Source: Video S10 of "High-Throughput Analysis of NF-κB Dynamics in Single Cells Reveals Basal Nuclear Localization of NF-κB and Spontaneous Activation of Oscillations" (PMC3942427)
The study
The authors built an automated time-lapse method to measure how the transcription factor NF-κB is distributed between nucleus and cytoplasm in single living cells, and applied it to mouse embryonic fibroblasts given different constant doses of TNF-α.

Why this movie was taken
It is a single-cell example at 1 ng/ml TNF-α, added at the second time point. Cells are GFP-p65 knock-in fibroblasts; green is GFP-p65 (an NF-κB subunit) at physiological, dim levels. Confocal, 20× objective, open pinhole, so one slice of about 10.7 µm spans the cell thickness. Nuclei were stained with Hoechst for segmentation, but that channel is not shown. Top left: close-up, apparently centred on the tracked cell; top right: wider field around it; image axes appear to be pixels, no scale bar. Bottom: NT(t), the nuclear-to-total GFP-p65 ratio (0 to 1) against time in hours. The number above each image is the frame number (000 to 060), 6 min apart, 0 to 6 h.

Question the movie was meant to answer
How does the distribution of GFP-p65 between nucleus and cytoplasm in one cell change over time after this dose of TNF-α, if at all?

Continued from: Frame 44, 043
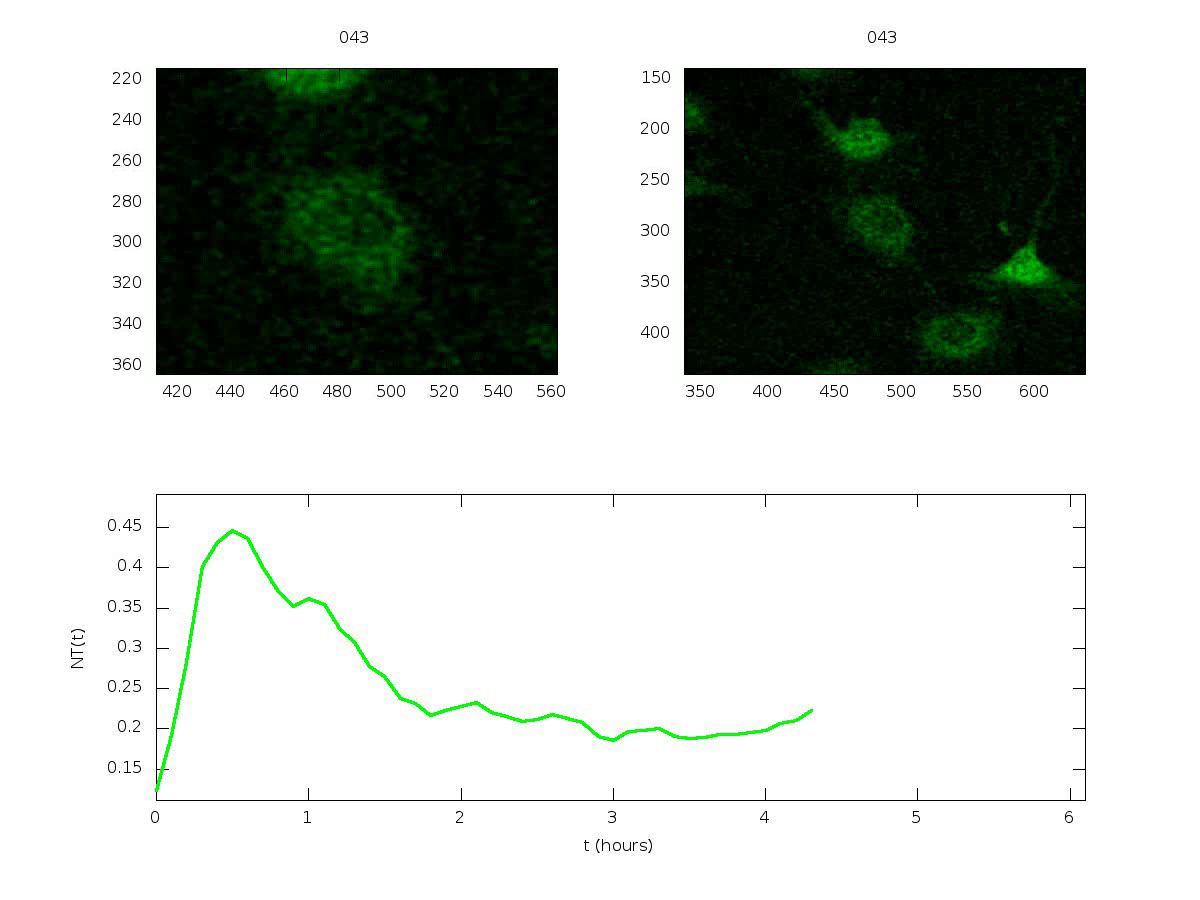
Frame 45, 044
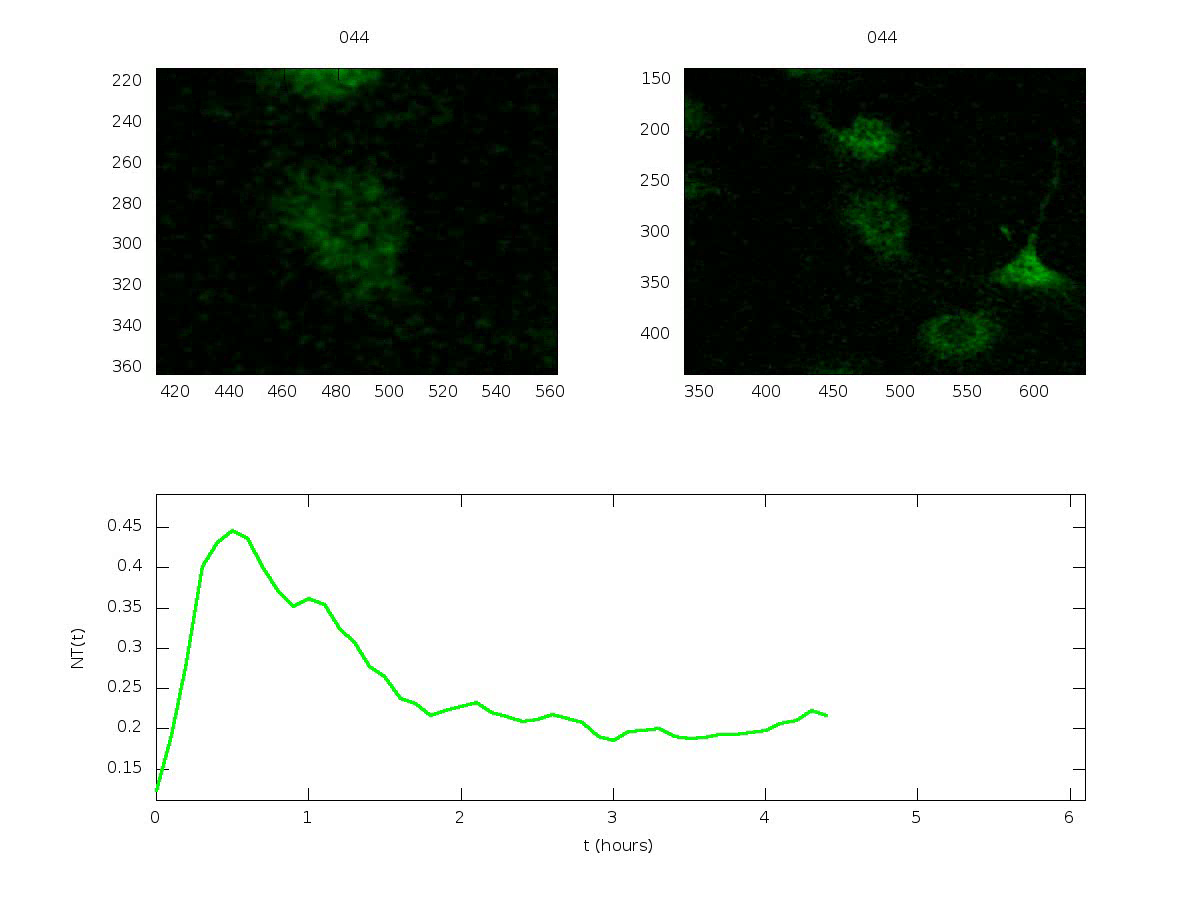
The tracked fibroblast's slow rise in nuclear NF-κB has paused, with import and export again nearly equal. NT slips from about 0.222 to 0.216, a step within the usual scatter, so it neither ends the climb nor shows a new exit; a little under 30% of the original rise remains 258 minutes after TNF-α. GFP-p65 now lies patchily across the cell with no readable dark nucleus, yet the nuclear share did not rise with this filling-in, so it is not evidence of a burst of entry.

The lower neighbour keeps a crisp ring around a dark nucleus in the same image, which weakens the field-wide softening I suggested for the last step. The tracked cell has drawn in along one side, so its own change of shape or height more likely lays cytoplasm over the nucleus, though slightly more even p65 could contribute.

Underneath, IκBα recapture is probably still matching the p65 freed by residual IKK activity. A weak, late second entry remains possible but unproven.

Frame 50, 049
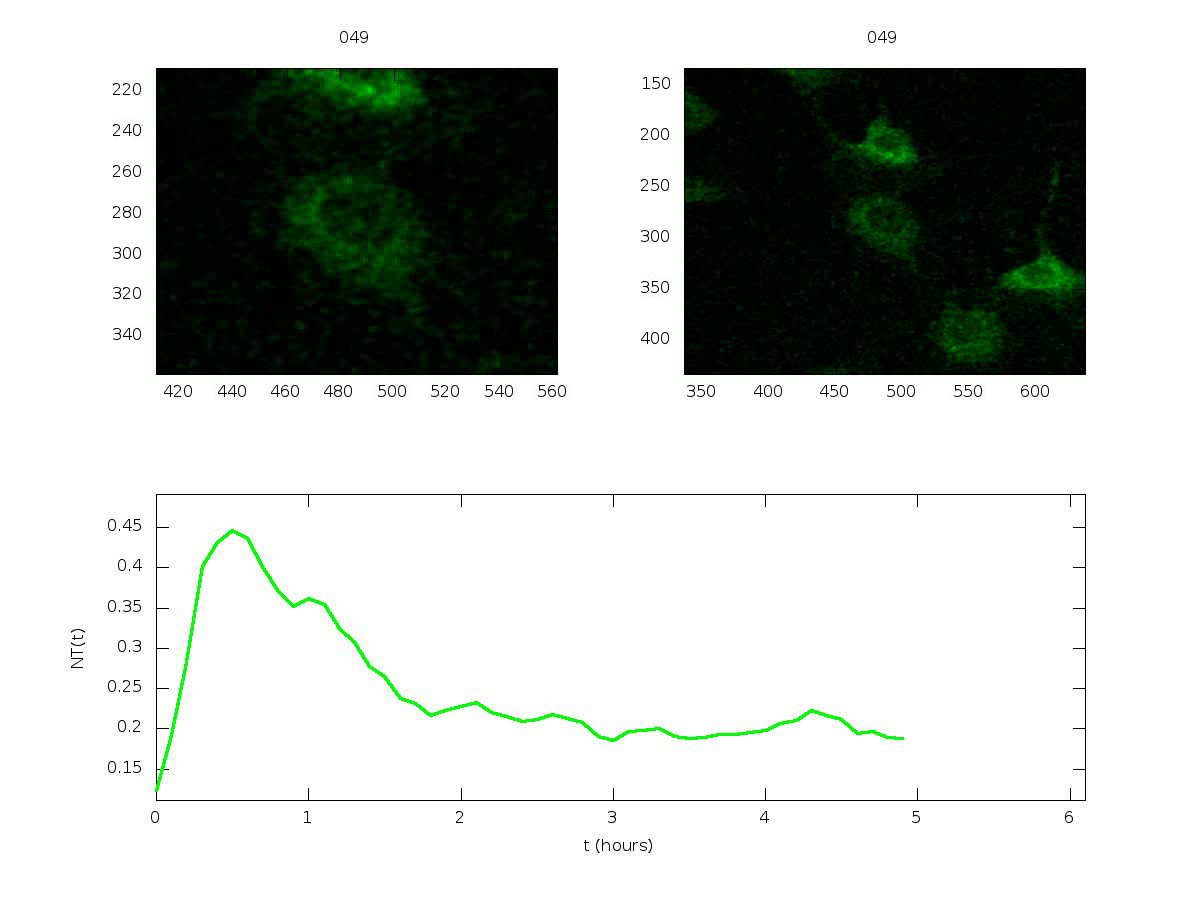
The tracked fibroblast has ended its slow climb, and its nuclear share of NF-κB is back at the earlier low. NT fell from about 0.216 to 0.211, dropped most steeply to 0.194, then eased to about 0.187, the level of its 3.5 h low; roughly a fifth of the original rise remains 288 minutes after TNF-α. GFP-p65 agrees, again ringing a dark nucleus.

The possible late second entry thus amounts to a hump of about 0.035, a tenth of the first pulse. It may be a heavily damped feedback cycle, in which a little freed p65 renewed IκBα and was recaptured. But the cell's shape changed as NT crested and the ring returned as NT fell, so cytoplasm overlapping the nucleus could explain it too. The nuclear share of an unstimulated cell in the same study (Video S6) also wanders by this much, so the hump cannot be assigned to TNF-α feedback.

The right-hand and upper cells now show darker centres, making p65 exit there more credible. The lower neighbour's ring has filled in patchily, in a single image too brief to call re-entry.

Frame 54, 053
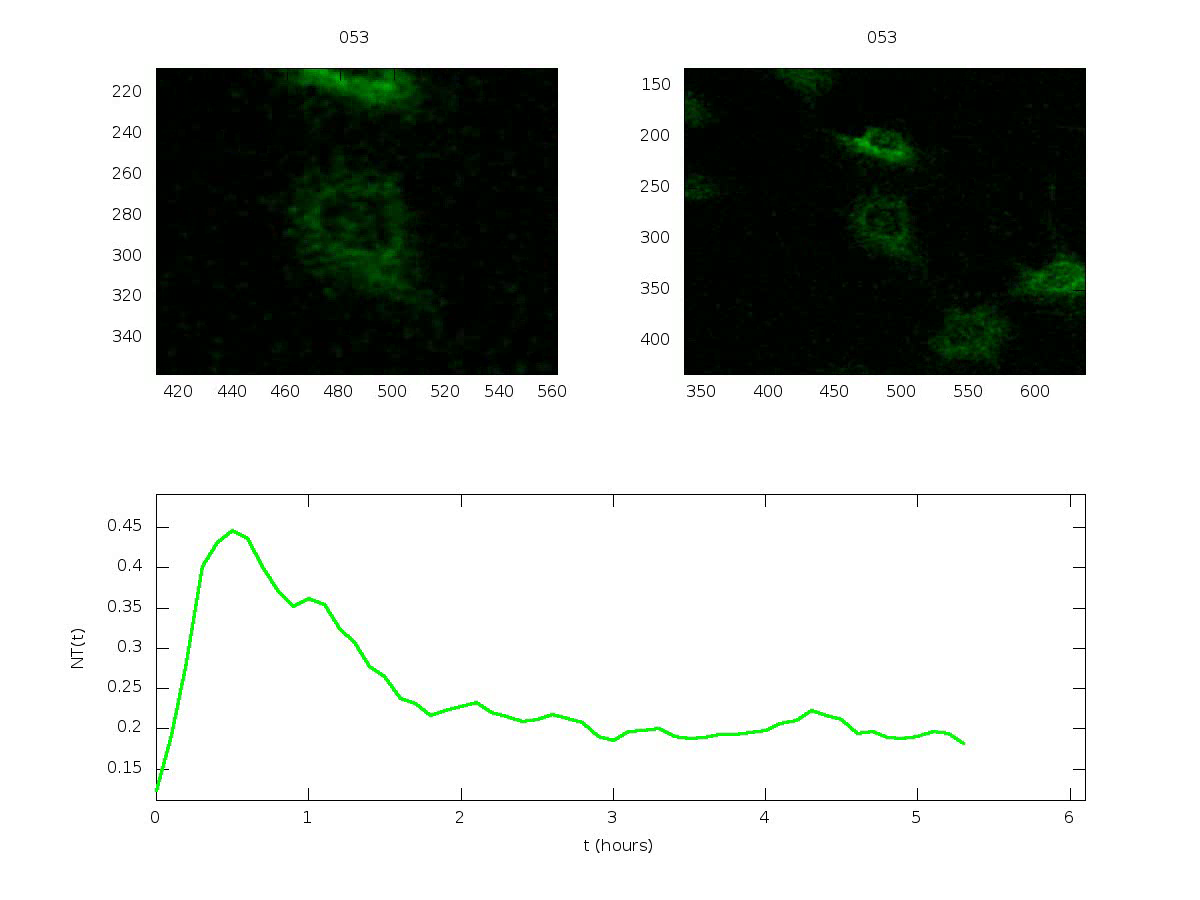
The tracked fibroblast continues to hold most of its NF-κB outside the nucleus, with no new entry. NT wandered up from about 0.187 to 0.196, then fell to about 0.18, marginally the lowest value since the first pulse. A little under a fifth of the original rise remains 312 minutes after TNF-α. GFP-p65 again rings a dark nucleus with faint signal inside, but the last step of about 0.013 is within earlier scatter, so one point does not show a renewed decline.

Renewed IκBα, probably with A20 limiting IKK, seems to absorb small imbalances without letting them grow into another pulse. The residue above 0.12 may be p65 still freed under continuing TNF-α, or overlapping cytoplasm.

The right-hand cell gave its clearest sign of p65 exit since entry: around 5.0–5.1 h GFP-p65 formed a distinct ring around a dark nucleus. Its centre now looks less sharply dark as the cell moves toward the field's edge. The upper cell has flattened around a small darker centre. The lower neighbour's ring reappeared for a time before turning patchy again, which weakens re-entry there.

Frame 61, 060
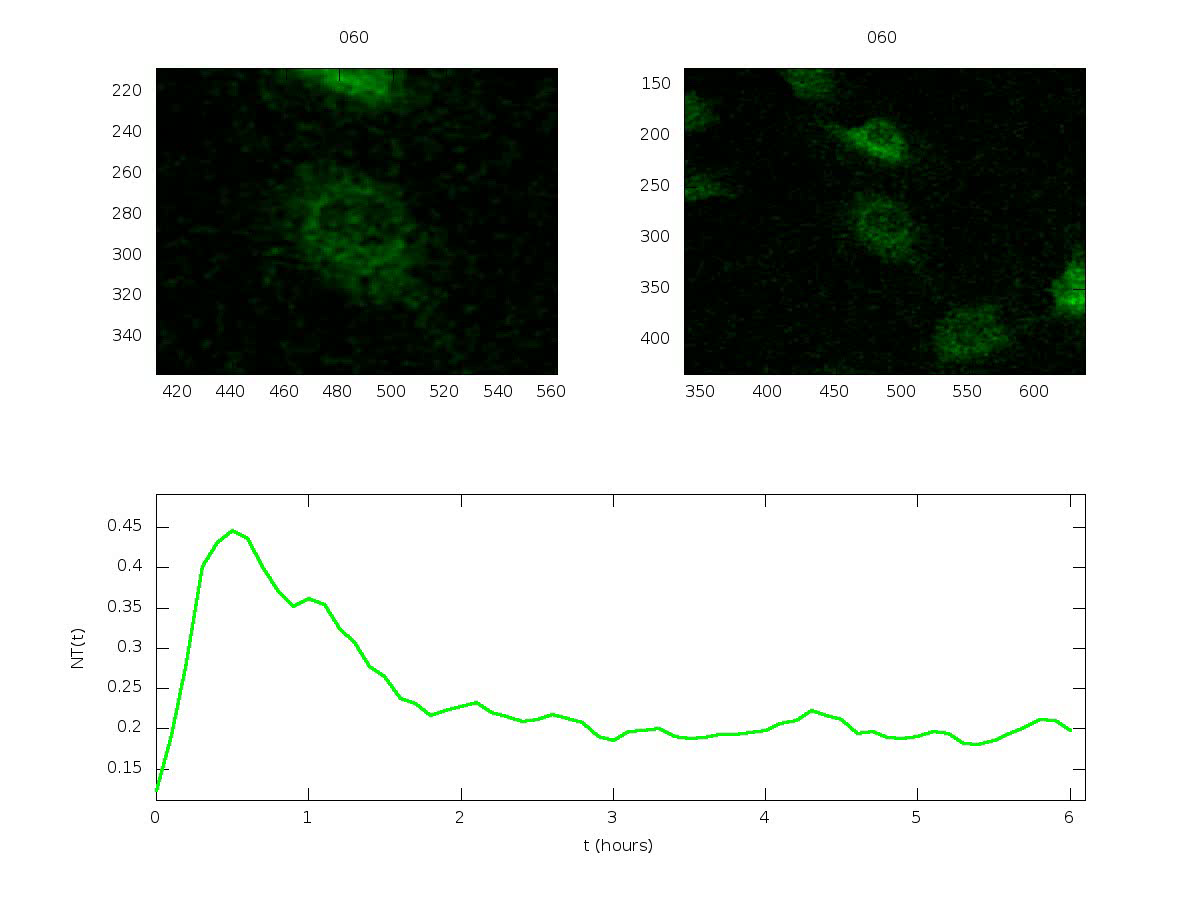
The tracked fibroblast's nuclear share of NF-κB made one more small rise and fall, ending the six hours without a second full pulse. NT bottomed near 0.18, climbed over about 24 minutes to 0.21, held briefly, then fell to about 0.197, leaving roughly a quarter of the original rise. GFP-p65's ring faded as the cell drew out a tail and NT began to climb, then partly returned while NT was still near its crest, and shows again now that the tail has shortened.

This hump crests about 1.5 hours after the one at 4.3 h, close to the usual spacing of NF-κB pulses in these cells (PMC4798970). But a smaller bump came between them at 5.1 h and earlier ones were unevenly spaced, so two humps do not make a rhythm. Both are about a tenth of the first pulse, accompany shape changes, and are no larger than the wandering of an unstimulated cell in the same study (Video S6). Weak, damped IκBα feedback cycles remain possible but undemonstrated.

Overall, this cell made one strong pulse, then kept a low nuclear share above rest, probably as IκBα resynthesis balanced residual IKK activity. The upper neighbour keeps a dark centre, while the lower one is fairly even, so no shared re-entry is evident.

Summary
In resting fibroblasts, IκB is known to hold NF-κB in the cytoplasm; TNF-α activates IKK, which has IκB destroyed and frees p65 to enter the nucleus. The tracked cell began with a dark nucleus and NT of about 0.12. The plotted NT was already 0.19 at 0.1 h, but the nucleus was still dark then, so the curve probably averages neighbouring time points. At 0.2 h the tracked cell and three neighbours lost their dark nuclei together, so entry was abrupt and shared. NT peaked at about 0.445 at 0.5 h.

Exit was slower: NT paused near 0.35–0.36 around 0.9–1.1 h and reached about 0.22 by 1.8 h. It averaged about 0.22 until 2.8 h, then about 0.20 until 6 h, with small humps at 4.3 and 5.8 h, while a cytoplasmic ring reappeared. Newly made IκBα probably recaptured p65, perhaps helped by A20 restraining IKK, while continuing TNF-α freed a little. The movie shows only p65 location, so these steps are inferred.

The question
NF-κB distribution changes strongly: this cell makes one fast, transient nuclear pulse, followed by a low nuclear share above its starting value, with no second full pulse in six hours. The movie answers clearly for this cell's main response. Frames 000–005 show entry and the peak, 006–018 the decline, and 018–060 the low phase; the ring at 029 and 060 supports cytoplasmic return. The dose does not dictate this pattern: another cell at 1 ng/ml (Video S9) crested again at 2.0 h. In GFP-p65 fibroblasts a minority make one pulse and then small irregular fluctuations (PMC2747007).

It answers only partly whether weak oscillations follow. The late humps are about a tenth of the first pulse, coincide with shape changes, and match the wandering of an unstimulated cell (Video S6, NT about 0.13–0.20 for 5.5 h). One cell cannot establish a typical response, dose dependence or mechanism.

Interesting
1. Nuclear p65 never returns to its starting share, and the nucleus stays less dark relative to its rim than at rest. Residual IKK activity may set a new balance, though the baseline is brief and cytoplasm may overlap the nucleus. Moderate confidence in the offset, low in its cause. Test: record a longer baseline, wash out TNF-α or inhibit IKK late, and image thin optical sections.

2. Why does this cell not pulse again when another at the same dose does? Modelling of these fibroblasts links one-peak responses to very strong IκBα induction or fast IKK inactivation (PMC2747007). Low confidence for this cell; the humps at 4.3 and 5.8 h may be no more than shape change or background wandering. Test: follow many cells with an IκBα reporter and a cytoplasmic volume marker, alongside untreated cells.

3. Neighbours enter together but appear to leave differently: the lower cell's dark centre becomes convincing near 2.9 h, the upper cell's near 4.5 h, and the right-hand cell's only around 5 h. The upper cell also brightened centrally again near 1.7 h, which could be a second entry or contraction. Differing IκBα or A20 synthesis could explain this, but contraction and movement hide nuclei. Low to moderate confidence. Test: measure NT in every cell with Hoechst, then stain the same cells for IκBα and A20 transcripts.

